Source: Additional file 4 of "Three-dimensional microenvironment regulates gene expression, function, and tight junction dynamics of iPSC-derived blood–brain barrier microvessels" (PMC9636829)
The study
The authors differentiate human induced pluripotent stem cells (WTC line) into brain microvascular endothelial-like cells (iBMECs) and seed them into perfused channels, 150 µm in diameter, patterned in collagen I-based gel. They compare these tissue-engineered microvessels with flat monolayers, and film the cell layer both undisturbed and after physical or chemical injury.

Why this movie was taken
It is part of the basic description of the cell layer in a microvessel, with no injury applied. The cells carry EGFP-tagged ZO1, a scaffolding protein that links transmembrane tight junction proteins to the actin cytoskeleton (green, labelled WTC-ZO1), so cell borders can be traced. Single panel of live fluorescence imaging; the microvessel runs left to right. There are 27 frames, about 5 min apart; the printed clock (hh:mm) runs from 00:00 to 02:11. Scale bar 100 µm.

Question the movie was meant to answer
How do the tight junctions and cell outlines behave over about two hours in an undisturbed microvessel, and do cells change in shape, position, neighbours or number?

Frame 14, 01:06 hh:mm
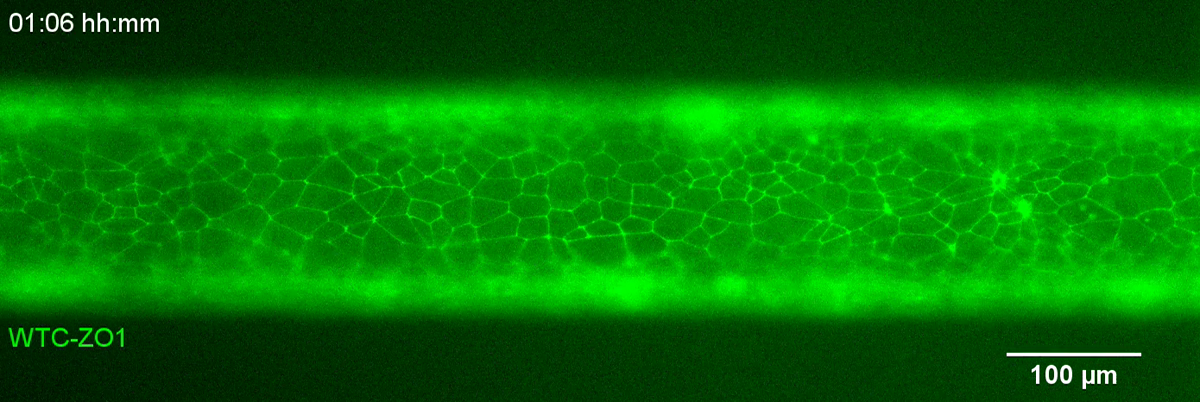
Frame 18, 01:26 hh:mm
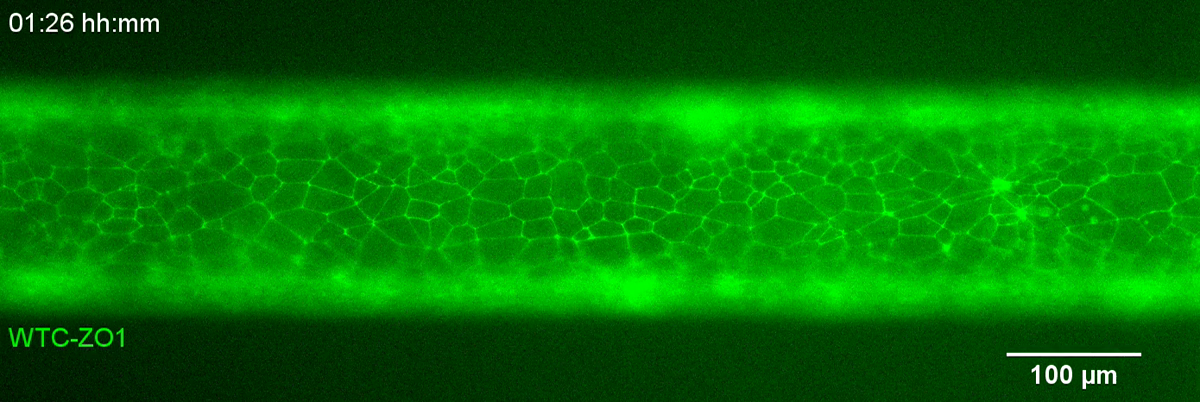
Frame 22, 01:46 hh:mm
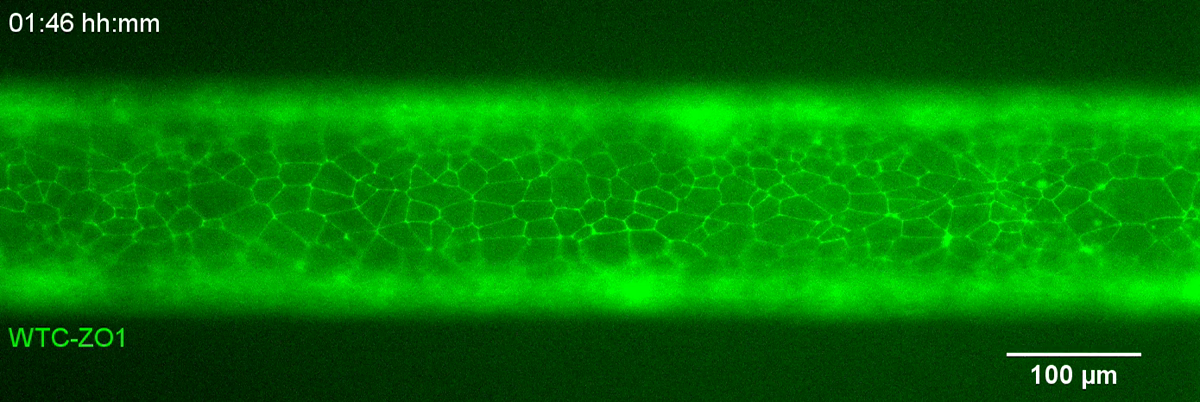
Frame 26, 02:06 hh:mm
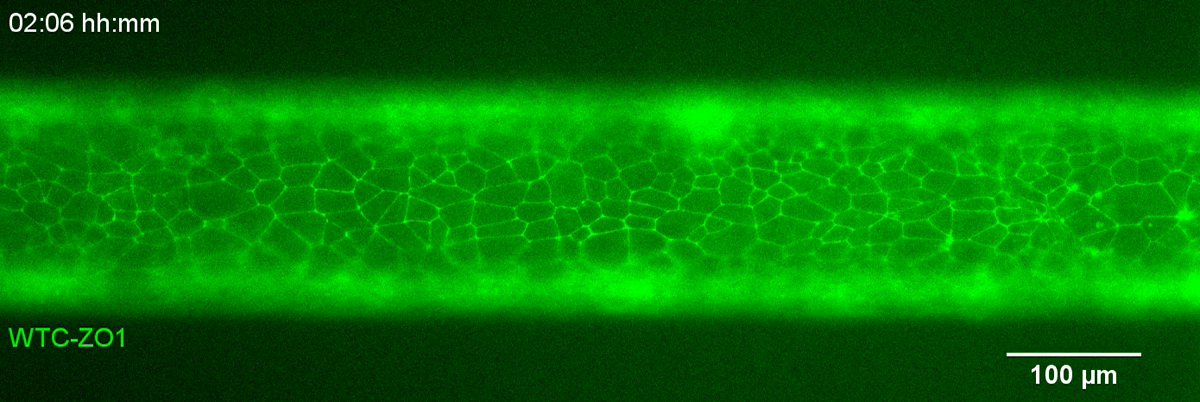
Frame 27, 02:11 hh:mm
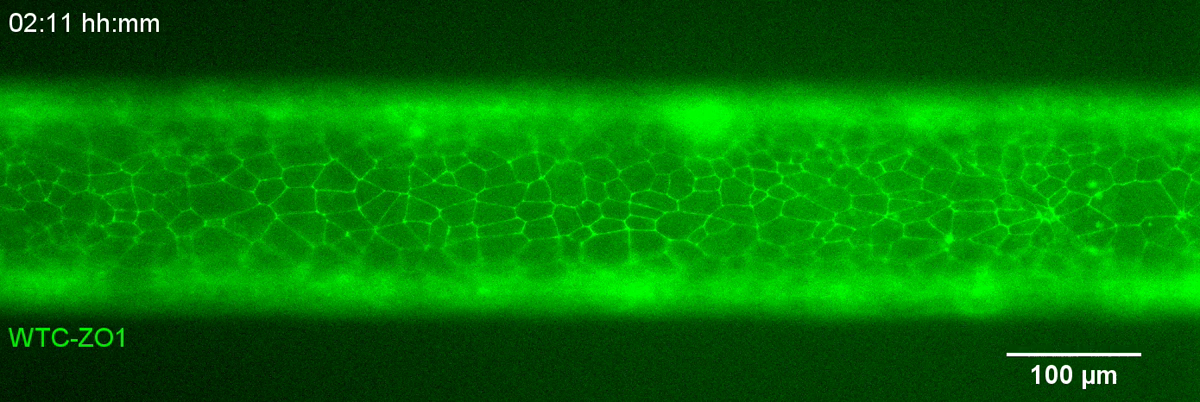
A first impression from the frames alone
Two cells are pinched in two by a neighbour's wedge, then become whole again. Frames: as described in the notes, a wedge enters each cell at about frames 12-13. ZO1 traces two compartments by frame 18, and each is one outline again by frame 23 and frame 27. No net cell is added. Both start close to the time when the broad cell farther along is contracting, which may be coincidence. Inference: a neighbour could transiently spread over or across the apical surface, building and then dismantling a tight junction. Alternatives are a failed or regressing cytokinesis that leaves a binucleate cell, or a fold. A reversible splitting of a junctional outline lasting roughly 50-70 minutes is not explained by the background.

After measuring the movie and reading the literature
Two dividing cells seem to become one again
In a lab-grown brain microvessel, two cells were pinched into two junction-bounded halves, one of them apparently the cell the paper shows as its example of division, and about 50 to 70 minutes later the border between the halves was gone in one cell and nearly gone in the other.

What could not be tested comes first: this movie has one label, so whether the cells were in mitosis and whether they ended with two nuclei is inferred. The result rests on two cells in one movie.

The first reader saw two cells pinched in two by a neighbour's wedge and later whole again. That is in the pixels. I found both, about 220 um apart. In cell Q a notch arrives from the cell above in f12-13, two ZO1-bounded compartments persist through f22, and the line between them is gone from f23 to the end. In cell P a wedge from the left crosses in f12-13 and withdraws, leaving one border that fades over f25-27. The barrier between compartments in Q goes from 0.00-0.31 to 0.68-1.26 and back to 0.00-0.15. In P it rises from about 0 to 0.31-1.03 and ends at 0.36, with a faint ridge left. Q is therefore clear and P only nearly complete. Ordinary borders rarely vanish: at most 2 of 856 tracked in the same period, with the same tracker recovering Q when seeded; P stopped just short of the cut-off. Focus was steady from f10.

The interpretation needs changing. Q appears to be the paper's own example of mitosis: Fig. 4D has the same neighbours, the same V-shaped notch, and intervals of -30, 0 and +30 min that fall on f7, f13 and f19. The match is by eye. The authors score mitosis from phase-contrast chromosomes and the ZO1 split. A neighbour's membrane following a furrow and withdrawing is ordinary epithelial cytokinesis (established knowledge). P has no such figure match.

The paper does not show the ending. Fig. 4D, S8B, S9 and S10 stop at +30 min, and the inclusion rule asks only for that. In the movie Q's border is gone at about +50 min and P's nearly gone at about +70 min, each leaving an outline about 2.4 times larger than before (hand traced). Late cytokinesis regression is the simplest reading. A ZO1-poor border between two real daughters is the main rival. Extrusion is less likely because the outline grows and no bright remnant forms.

Regression is a known outcome (PMC6259594), so this is a new case of a known kind. It matters mainly as a caution that one published example division may not have held. No rate follows from two cells: unseeded screens missed Q, and the ablation movie could not test it. The Hoechst and phase channels described in Methods would settle it.

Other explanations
1. Normal division whose daughter border becomes ZO1-poor, tilted or out of focus, daughters still separate: about 25%. For: one label, 10x widefield, weak new border. Against: neighbouring borders persist and at most 2 of 856 tracked borders vanish this way.
2. One daughter extruded or slid beneath the other: about 8%. Against: the combined outline grows and no bright spot forms, unlike the shrinking cell at x955,y240.
3. First reader's reading, a neighbour transiently covering a non-dividing cell: about 5% for Q, about 12% for P, which has no figure match. Against: Q is apparently the paper's mitosis example.
4. Fold, debris, focus or display artefact: about 2%. Against: steady focus, two sites, gradual course.

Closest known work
Nearest opened: PMC9636829, the source: same movie and apparently the same cell, mitosis to +30 min; left as new is only what happens to that border at +50 min and later.
PMC6259594 (opened at passages): review; lagging chromatin can cause regression of cytokinesis and polyploidy, and dividing epithelial cells act on neighbours through junctions. Same mechanism, no ZO1 movie of these cells.
PMC3742740 (opened at passages): ZO-1 depletion makes NCI-H460 cells fail cytokinesis; here ZO1 is tagged, not removed.
PMC5543552 (opened at passages): related cells under shear, divisions scored by eye in phase contrast; searched terms gave no refusion passage.
PMC4844753 (search abstract only): larger binucleate mammary cells from cytokinesis failure.
PMC5361196 (search abstract only): junction tension in dividing Xenopus epithelium.
A Xenopus paper on barrier maintenance during cytokinesis is recalled but was not found: a lead only.

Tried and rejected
Watershed split/merge detection gave very many false events. Unseeded pair screens did not recover Q, so they say nothing about how common such events are; the a check tracker does recover Q when seeded, and is used only as a stability control for ordinary borders. The backward (split) controls are weak because Q's and P's seeds converge after tracking back. I looked through the field at eight time points and noted no further notch-type split that kept its daughters, but this was not systematic, so no failure rate is claimed. Other regions seen in checks did not match the described cells. A link with the contracting cell farther along was not tested.

